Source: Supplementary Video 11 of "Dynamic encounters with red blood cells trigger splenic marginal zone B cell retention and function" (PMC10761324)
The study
The authors study CD97, an adhesion G-protein-coupled receptor on mouse spleen marginal zone B cells, and its ligand CD55. Here they use a cultured human cell line to test what a pulling force applied through CD55 does to a cell carrying CD97.

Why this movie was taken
It is the first of two examples with a mutant CD97 (PBM) lacking the last six amino acids, a motif that can bind PDZ-domain proteins; companion movies use normal CD97 and a mutant that is not cleaved. HEK293T cells express PBM CD97–Scarlet (shown green) and an anillin–GFP reporter of active RhoA (shown blue). A 2.2 µm bead coated with mouse CD55 is held in an optical trap, touched to the cell for about 30 s, then pulled away at 2 µm/s. Single panel; the white circle marks the pulling area. The blue arrowhead marks the pulling point: it appears when pulling starts and disappears when it ends. Clock in minutes:seconds, 0 to 15 s. Scale bar 3 µm.

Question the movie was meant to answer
Does the active-RhoA signal at the bead site change when the bead is pulled, and if so when and for how long?

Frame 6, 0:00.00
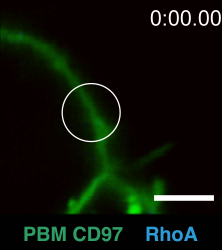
The HEK293T cell carries CD97 lacking its last six residues in its plasma membrane, and the receptor–Scarlet outlines the cell edge as a continuous band through the pulling area. CD97 is normally cut in its GAIN domain into two parts that stay associated: an extracellular fragment that binds CD55, and a seven-helix membrane fragment. In other work on adhesion GPCRs, force can separate the parts and expose a tethered agonist; CD97 can couple to Gα12/13, whose RhoGEFs load RhoA with GTP. RhoA-GTP then drives actin assembly and myosin contraction, and would recruit the anillin reporter from cytosol to membrane. This mutant should keep the cleavage site but lose PDZ-protein binding, so the pull tests whether that tail link is needed for force to reach RhoA.

The cell is at its pre-pull baseline: no arrowhead is present, and the reporter shows only scattered faint specks, with no accumulation at the bead site. CD55 contact alone has therefore not produced a visible RhoA patch here. The receptor is not clearly clustered under the bead, which is itself unlabelled; a slight outward thickening in the circle could be adhesion or ordinary membrane folding. Brighter CD97 below probably marks overlapping membranes and contact with a neighbour, with a thin protrusion nearby.

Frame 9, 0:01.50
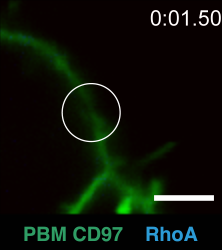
The cell is still in bead contact without a marked pull, as no arrowhead has appeared, and RhoA remains at baseline at the bead site. Reporter specks along the edge away from the circle and at the junction with the neighbour are sparse and shift between frames, so they don't establish a local rise in RhoA-GTP.

The CD97 band inside the circle becomes dimmer and more diffuse by 1.5 s, while the membrane on either side stays continuous. Receptor loss is unlikely this fast without a marked pull; more probably the membrane under the bead has tilted, ruffled or moved slightly out of focus, perhaps under bead pressure. No outward tether forms.

Near the neighbour, the brightest CD97-rich structure drifts about half a micrometre and changes shape. This is probably a mobile fold or protrusion, since the cortex keeps remodelling the surface. Such background motion means that a pull response must be judged by sustained reporter gain at the bead, not by membrane movement alone.

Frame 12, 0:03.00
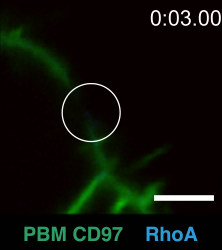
The membrane at the bead site is probably being bent or moved out of the optical section before the marked pull: the CD97 band inside the circle loses about two-thirds of its remaining signal between 1.5 and 3 s, until its upper half is nearly gone. The flanks lose far less, so general bleaching doesn't explain the gap. The thinned lower half sits 0.3–0.45 µm further into the cell, which fits bead pressure, but the upper flank retreats by about 0.3 µm and the neighbour junction by nearly 0.2 µm, so much of this is movement of the whole edge or drift. Receptor diffusion toward a bead contact outside this plane is possible; endocytosis would usually be slower.

Anillin reporter specks now recur on the dim lower membrane in the circle, from about 2 s. They are no stronger than those at the neighbour junction, and reporter also rises somewhat along the upper flank, away from the bead. They are at most a weak hint of RhoA-GTP and, with no arrowhead, can't be assigned to pulling.

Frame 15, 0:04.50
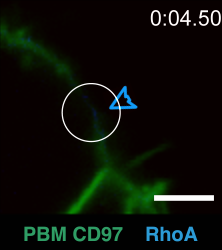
The bead now begins to pull on the cell through CD55 and CD97: the arrowhead first appears at 4.5 s, having been absent at 4 s. At this first pulled time point the anillin reporter forms a thin, almost continuous line along the membrane in the circle, where before there were only loose specks. The line is still weak. Reporter had already risen along the upper flank and at a distant fold by 4 s, before any marked pull, so cortical RhoA or the plane of focus was already changing away from the bead. Those sites and the neighbour junction then stop gaining at 4.5 s, so a general brightening doesn't explain the line itself.

This may be the start of local RhoA-GTP accumulation, but it comes within half a second of the pull. The pull may instead have drawn the membrane edge-on into focus, aligning reporter already present, and the edge's lost upper part faintly returns. The edge moves outward by about 0.35 µm, but that movement starts by 4 s, before the arrowhead, and the flank and neighbour junction move about 0.2 µm with it. Only part of the step is therefore likely to be the bead's local pull. No long CD97-rich tether is visible. A real response should persist or strengthen.

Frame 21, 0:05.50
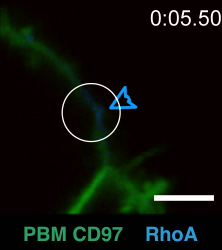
RhoA-GTP is probably rising in the cortex at the bead site, although part of the gain is membrane coming back into view. Over the first second of pulling, the anillin reporter in the circle about triples and changes from a thin line into a brighter band, densest at the bend facing the pulling point. CD97 in the circle rises too, by about 1.6-fold, and right at the bend the two signals roughly double together. The membrane steps outward by about 0.3 µm by 5 s and then eases back, while reporter has already nearly doubled by 5 s and keeps rising to 5.5 s. The order of events therefore doesn't separate RhoA activation from refocusing; the larger reporter gain across the circle favours activation. Reporter along the upper flank rises only next to the circle, and at the distant fold it doesn't rise, so the gain is local.

If the gain lasts, it would suggest that force can reach RhoA without the PDZ-binding tail, plausibly through Gα12/13 and a RhoGEF, though neither is seen here. At 2 µm/s the bead should have travelled about 2 µm, far more than the membrane did. CD97–CD55 bonds may therefore have broken, or a tether too thin to see may connect them.

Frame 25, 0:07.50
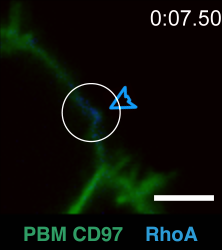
RhoA-GTP is now probably held in a local cortical zone at the bead site. Three seconds after the arrowhead appeared, the anillin reporter still marks the membrane in the circle, having climbed until 6.5 s and then levelled off, densest at the bend facing the pulling point. CD97 follows a similar course in this interval, rising by about a fifth to 6.5 s and then holding, so membrane returning to focus still contributes. Measured from the start of the pull, however, reporter in the circle has risen about fourfold and CD97 less than twofold, so refocusing or extra membrane alone explains the patch poorly. Persistence of the signal favours a force response without the PDZ-binding tail, although one cell cannot establish this.

The edge above and below the bend shifts inward by roughly 0.2–0.4 µm, while the bend retreats about 0.2 µm and becomes more angular. RhoA-driven myosin tension could pull the flanks in while residual CD97–CD55 attachment holds the bend, but the neighbour junction also shifts, so drift or wider cell movement may contribute. Elsewhere, the neighbour's protrusion shortens and a far fold sprouts an extension without comparable reporter gain, arguing that remodelling alone does not produce this patch.

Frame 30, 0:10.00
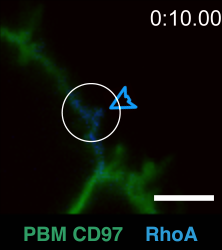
Active RhoA rises further at the bead site and is probably spreading into neighbouring cortex, so the local zone no longer stays confined. In the circle the anillin reporter gains about half again from 7.5 to 10 s while CD97 gains only about a tenth, the best evidence so far that RhoA activation, and not returning membrane, drives the signal. From about 8 s reporter also strengthens along the lower membrane, roughly tripling by 9 s and reaching the neighbour junction by 9–10 s, again with little CD97 gain. RhoA-GTP or an active RhoGEF may diffuse along the membrane, since about 1.5 µm in two seconds is plausible, or tension may activate RhoA along the edge. The junction may also have its own RhoA activity. Along the upper flank and at the far fold, reporter roughly doubles at 8–8.5 s but is back to its earlier level by 9.5–10 s, so the change is lasting only at the bead site and below it.

The bend sharpens into a short, reporter-labelled spur toward the pulling point while the edge beside it retreats by 0.1–0.2 µm. Residual CD97–CD55 attachment could hold the tip, perhaps as a tether base, while actomyosin draws in the sides, but the junction and far fold also move, so wider cell movement contributes. The arrowhead remains, so this shows a response sustained through 5.5 s of marked pulling, not its persistence afterward.

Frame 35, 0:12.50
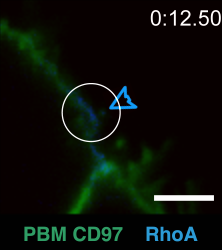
Active RhoA persists at the bead site but has stopped increasing there, while the cell loses its pulled shape. Reporter in the circle holds its level to 11.5 s, then drops by about a fifth by 12.5 s although CD97 there rises slightly, so local RhoA-GTP may be past its peak even with the arrowhead still present. The reporter-labelled spur thins from 10.5 s, leaving by 12.5 s a faint speck about 0.5 µm beyond the edge that carries CD97 as well as reporter and so is probably membrane. The spur has probably narrowed into a tether too thin to see, or its CD97–CD55 attachment has failed. The edge just above the bend relaxes outward by about 0.15 µm and the bend becomes blunter, while the flank farther away continues inward. Behind the bend, a faint CD97-labelled curl appears inside the edge from about 12 s, probably membrane folding or tilting as the pulled shape collapses.

Reporter shifts toward the other end of the lower membrane: between 10 and 12.5 s it gains about half again there and at the neighbour junction, without a rise in total CD97 at the junction. CD97 becomes more compact there, so gathered membrane or the junction's own RhoA could contribute. The junction also moves about 0.25 µm toward the bead site, which would fit contraction of this reporter-rich stretch, though whole-cell movement is possible. The arrowhead remains 8 s after it first appeared, so decay after pulling is still untested.

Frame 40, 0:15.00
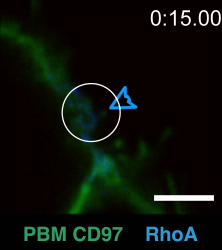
RhoA probably remains active at the bead site to the end of the movie, but its zone becomes more diffuse. The dense reporter line along the bend persists to about 13 s, then loosens into a broader patch by 15 s, about 1 µm wide, dimmer at its brightest points. Total reporter in the circle doesn't fall over this interval, so the loosening doesn't show RhoA being switched off by GAPs. The CD97 curl behind the bend grows into a loop, and reporter comes to trace it, so folding or tilting membrane is probably spreading the same signal over more area.

On the upper flank next to the circle, and on the lower membrane, reporter and CD97 rise together as the CD97 band widens and blurs, so a further spread of RhoA-GTP there is uncertain. At the neighbour junction the reporter zone broadens without a clear net gain, and CD97 widens there too. The faint speck beyond the bend holds its position within about 0.2 µm, which fits a residual tether better than full relaxation, though detached membrane is possible.

In this cell, the reporter gain begins within about a second of pulling, is greatest relative to CD97 near 10 s, and lasts through 10.5 s without return to baseline. The PDZ-binding tail therefore seems dispensable for this response; because the arrowhead never disappears, its duration after pulling remains unknown.

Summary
CD97 on the HEK293T cell binds CD55 on the bead. From other work, force may separate CD97's cleaved fragments and expose a tethered agonist, and Gα12/13 (PMC6976652, PMC12384904) and a RhoGEF could then load RhoA with GTP; none of these steps is visible here. The anillin reporter gathers where RhoA is active. Before the pull (0 to 4 s), reporter is sparse at the bead site and rises somewhat more along the upper flank and a distant fold, while CD97 in the circle loses about four-fifths of its signal, probably because the membrane leaves the optical section. The edge starts moving outward by 4 s and pulling is marked from 4.5 s, when a thin reporter line appears. By 5.5 s the line is a band, with CD97 partly returning. Reporter levels off from 6.5 to 8 s, then rises again to 10 s with little CD97 gain, extending toward the neighbour junction as the bend forms a short spur. Reporter along the upper flank rises only briefly, at 8–8.5 s. After 11.5 s the bead-site signal drops by about a fifth, the spur thins to a faint speck, and a CD97 curl appears behind the bend. By 15 s reporter is spread over this folded membrane.

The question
The movie answers partly. Active-RhoA signal probably rises at the bead site with the pull: it is near baseline to 4 s, appears as a line at 4.5 s, has about tripled by 5.5 s, peaks at 10–11.5 s at about six times its 4.5 s level, and is still present but more diffuse at 15 s. It therefore lasts at least 10.5 s. The arrowhead never disappears, so decay after pulling can't be judged. CD97 in the circle also about doubles from 4.5 to 6.5 s, so returning membrane contributes to the early gain; the later rise, from 7.5 to 10 s, is mostly without CD97. In the companion movies, neither cell with the non-cleaved mutant shows a comparable gain, and in one of them CD97 at the site doubles with almost no added reporter. The second cell with this tail mutant does gain reporter, peaking about 6 s after the pull. With normal CD97, reporter also appears at the site, in one cell for only about 5 s. The PDZ-binding tail appears unnecessary; whether it limits how long the response lasts needs more cells.

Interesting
1. Reporter extends from the bead site to the neighbour junction by 10 s, without matching CD97 gain, and the junction moves about 0.5 µm toward the bead site between 8 and 15 s. RhoA-GTP may diffuse or tension may activate it, and the edge may then contract. Moderately sure of the extension, unsure of the cause. Test with kymographs normalised to a membrane dye, isolated cells without neighbours, and RhoGEF or myosin inhibitors.

2. CD97 dims at the bead site before the pull and recovers to only about half its starting level by 10 s. CD97 also dims before the pull in companion cells, so this could be membrane tilt under the bead, receptor redistribution, or local bleaching. The dimming is clear; the cause is a guess. Test with fast z-stacks, an inert membrane marker and an uncoated bead.

3. The spur thins to a faint speck about 0.5 µm beyond the edge, labelled for CD97 and reporter and still present at 15 s. A thin tether may keep loading CD97, or signalling may outlast bond failure. Low confidence. Test by recording trap force and bead position with a membrane dye, and by deliberately releasing the bead.

